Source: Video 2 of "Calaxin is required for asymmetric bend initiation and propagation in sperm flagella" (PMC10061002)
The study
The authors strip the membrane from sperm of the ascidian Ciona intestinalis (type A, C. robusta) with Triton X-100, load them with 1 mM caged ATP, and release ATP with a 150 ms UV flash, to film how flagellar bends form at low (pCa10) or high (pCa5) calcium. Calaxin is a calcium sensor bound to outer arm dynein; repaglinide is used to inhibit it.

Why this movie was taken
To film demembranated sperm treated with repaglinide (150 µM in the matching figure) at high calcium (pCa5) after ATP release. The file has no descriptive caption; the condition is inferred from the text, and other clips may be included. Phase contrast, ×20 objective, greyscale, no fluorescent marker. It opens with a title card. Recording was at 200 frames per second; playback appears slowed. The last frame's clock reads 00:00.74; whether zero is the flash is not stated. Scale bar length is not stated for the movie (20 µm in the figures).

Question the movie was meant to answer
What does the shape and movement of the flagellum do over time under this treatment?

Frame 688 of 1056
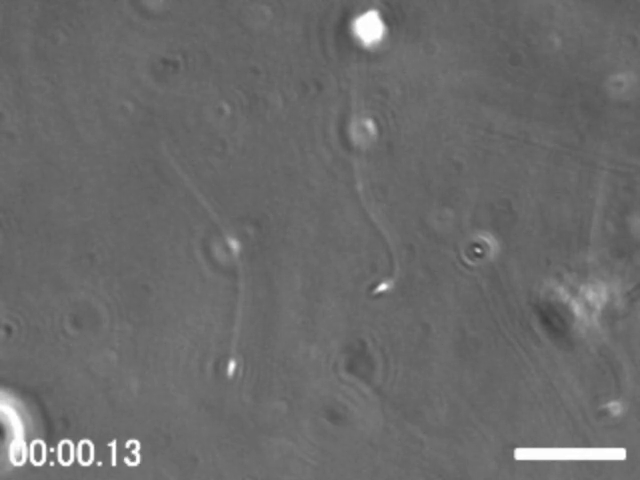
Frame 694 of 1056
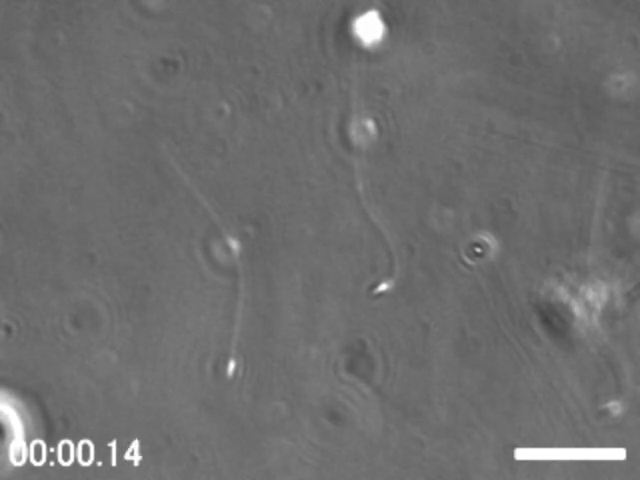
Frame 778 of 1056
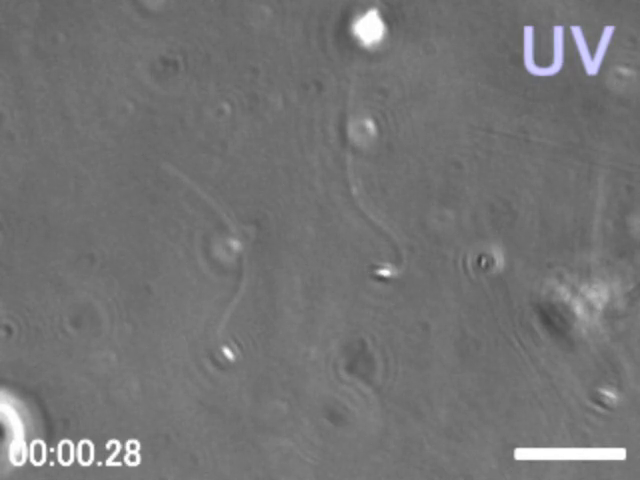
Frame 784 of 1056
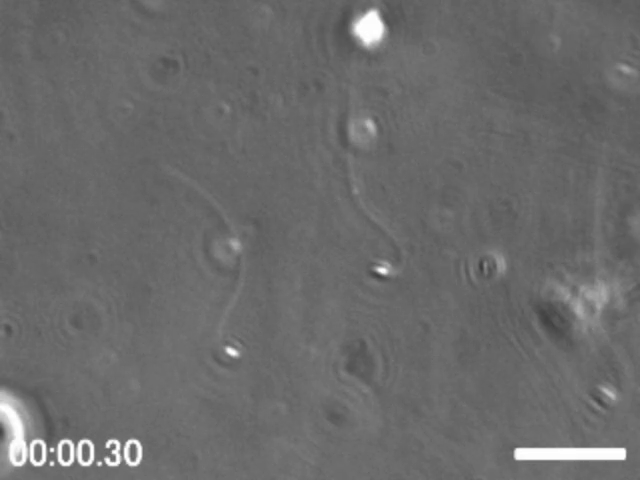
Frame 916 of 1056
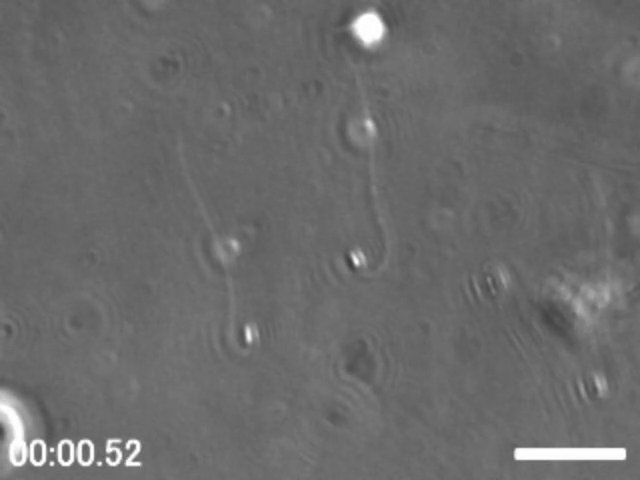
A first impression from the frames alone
Arrest develops in two steps: paired opposing bends grow first, then the distal member unbends while the basal hook closes. Frames: by 0.24-0.30 s each axoneme has a tightening basal bend and an opposite bend farther out. By 0.34-0.39 s the outer bend opens while the basal bend goes on closing into a hook, which then holds. Known: along an inextensible axoneme, paired opposite bends can cancel so little net sliding reaches the tip, whereas one uncompensated hook should leave net doublet displacement through the straight shaft. Inference: the defect may be failure to keep or start the opposing bend, i.e. failed switching on the other side, rather than simple failure to move an existing bend. The change falls near the end of the flash, so rising ATP could also drive it.

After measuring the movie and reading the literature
Drug-stalled sperm tails briefly balance opposite bends
In two of two drug-treated sea-squirt sperm tails in one recording, a growing bend near the head was at first partly balanced by an opposite bend farther out, which then flattened while the first bend closed into a lasting hook; why this happens was not tested, and untreated tails also reach an unbalanced bend before they beat.

What could not be tested comes first: the cause. There is one flash length, no sliding marker, and one drug-treated field with two usable cells.

Within that field the reader's sequence is real in 2 of 2 tails. About 70-80 ms after UV onset a basal bend starts and an outer bend of opposite sense deepens with it. For the next 20-30 ms they partly cancel: at 98 ms the right tail has gained 17 degrees at the base and 15 outside; at 108 ms the left has gained 37 and 26. The outer gain peaks at 48 degrees (left, 148 ms) and 17 (right, 128-138 ms) and is gone by about 200-220 ms. The outer shaft then ends flatter than at rest while the hook is held. A second measure gives the same order, though with smaller net angles. The outer bend mostly opens in place; 1 of 2 shows a small tipward shift. One correction: both tails carried an outer bend of 35-48 degrees before UV, so step one enlarges a resting bend.

The interpretation is not supported. The reader said it would fail if control tails pass through the same unbalanced state. In 2 of 2 DMSO tails a large net bend builds with little opposing bend before they beat. In 1 of 2 an opposing bend of 34 degrees grows and then halves; in the other there is none that I can measure. The published arrested cell keeps its weak opposing bend to about 245 ms while its hook stands. So losing the outer bend neither separates blocked from control tails nor is needed for arrest. The bend the paper calls missing starts at the base, not out on the shaft, and failed switching is already the paper's conclusion.

Two things weaken this comparison. The controls' resting arc has the same sense as their hook, while the drugged tails' is opposite. And in the control the opposing bend fades as the basal bend advances into it, which may not be the same event as opening in place.

I think the outer bend is mainly the shaft's mechanical response to a basal bend, held back by drag and cross-links; this is inference, about 60%. It does not by itself explain why the shaft ends flatter than at rest. Flash end coincides with the turnover in the left tail but not clearly in the right. Static bodies touch both drugged tails and may add drag.

What is left is a small measured detail in two cells: partial balance at start-up, plotted in one published cell but not discussed.

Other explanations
1. First reader: loss of the opposing member is the switching failure. FOR: loss accompanies closure of the fixed hook in 2 of 2. AGAINST: 2 of 2 controls pass through a little-compensated state (net 82-122 deg with 4 deg or less opposing, and net 105 deg with 15 deg), the reader's own refuter; the published arrested cell keeps its weak opposing bend. Limit: the controls' resting arc has the same sense as the hook, the drugged cells' the opposite, so the comparison is not clean. About 10%.
2. Rising ATP or flash end drives step 2. FOR: left turns over at 148-158 ms, at flash end. AGAINST: right is near its plateau from about 98 to 168 ms, and the published opposing contour lasts to about 245 ms. One flash length, so not separable. About 15%.
3. Adhesion at static bodies shapes both bends. FOR: 2 of 2 drugged tails cross one. AGAINST: they slide past it, and the one control with an outer increment has no mid-shaft blob. About 10% as main cause, likely a contributor.
4. A travelling bend leaves the tip. FOR: about 4 um tipward shift in 1 of 2. AGAINST: none in the other. About 5%.

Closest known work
Nearest is the source, PMC10061002 (opened): same arrest, same switching inference, opposing curvature plotted in one cell. Left as new: only the measured partial balance of basal and outer bends at start-up, and its loss, in 2 cells. PMC11178939 (opened in passages): zebrafish E130A-calaxin; calcium binding needed for basal curvature but dispensable for bend propagation; no start-up transient in the passages read. PMC4749303 (opened in passages): bull sperm models, oscillatory sliding and bend formation; no paired-bend start-up in the passages read. PMC6249098 (not opened, search opening only): switch-point view. Older start-up and quiescence papers (Goldstein 1979; Gibbons and Gibbons 1980) are cited by the source but were not returned by my searches, so prior description there is not excluded. That paired bends limit net sliding and that passive tails show counterbends is recalled background, not tested here.

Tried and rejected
The first kymograph used a clock at half the true rate; corrected from a check on. Polar unwrapping about the blob is disturbed near the blob and by false ridges. Min-cost traces cut across the hook in many late frames, so head rotation was used; late right-head angles jitter by up to 30 deg. DMSO left traces shorten from 787 and fail from 793; the right trace at 715 fails. Missing trace lengths make the last DMSO-left values (155-165 ms) the least certain. DMSO-right tip tangent is noisy, which could hide a small opposing increment. Not possible here: varying flash length, sliding beads, a second drug-treated movie.

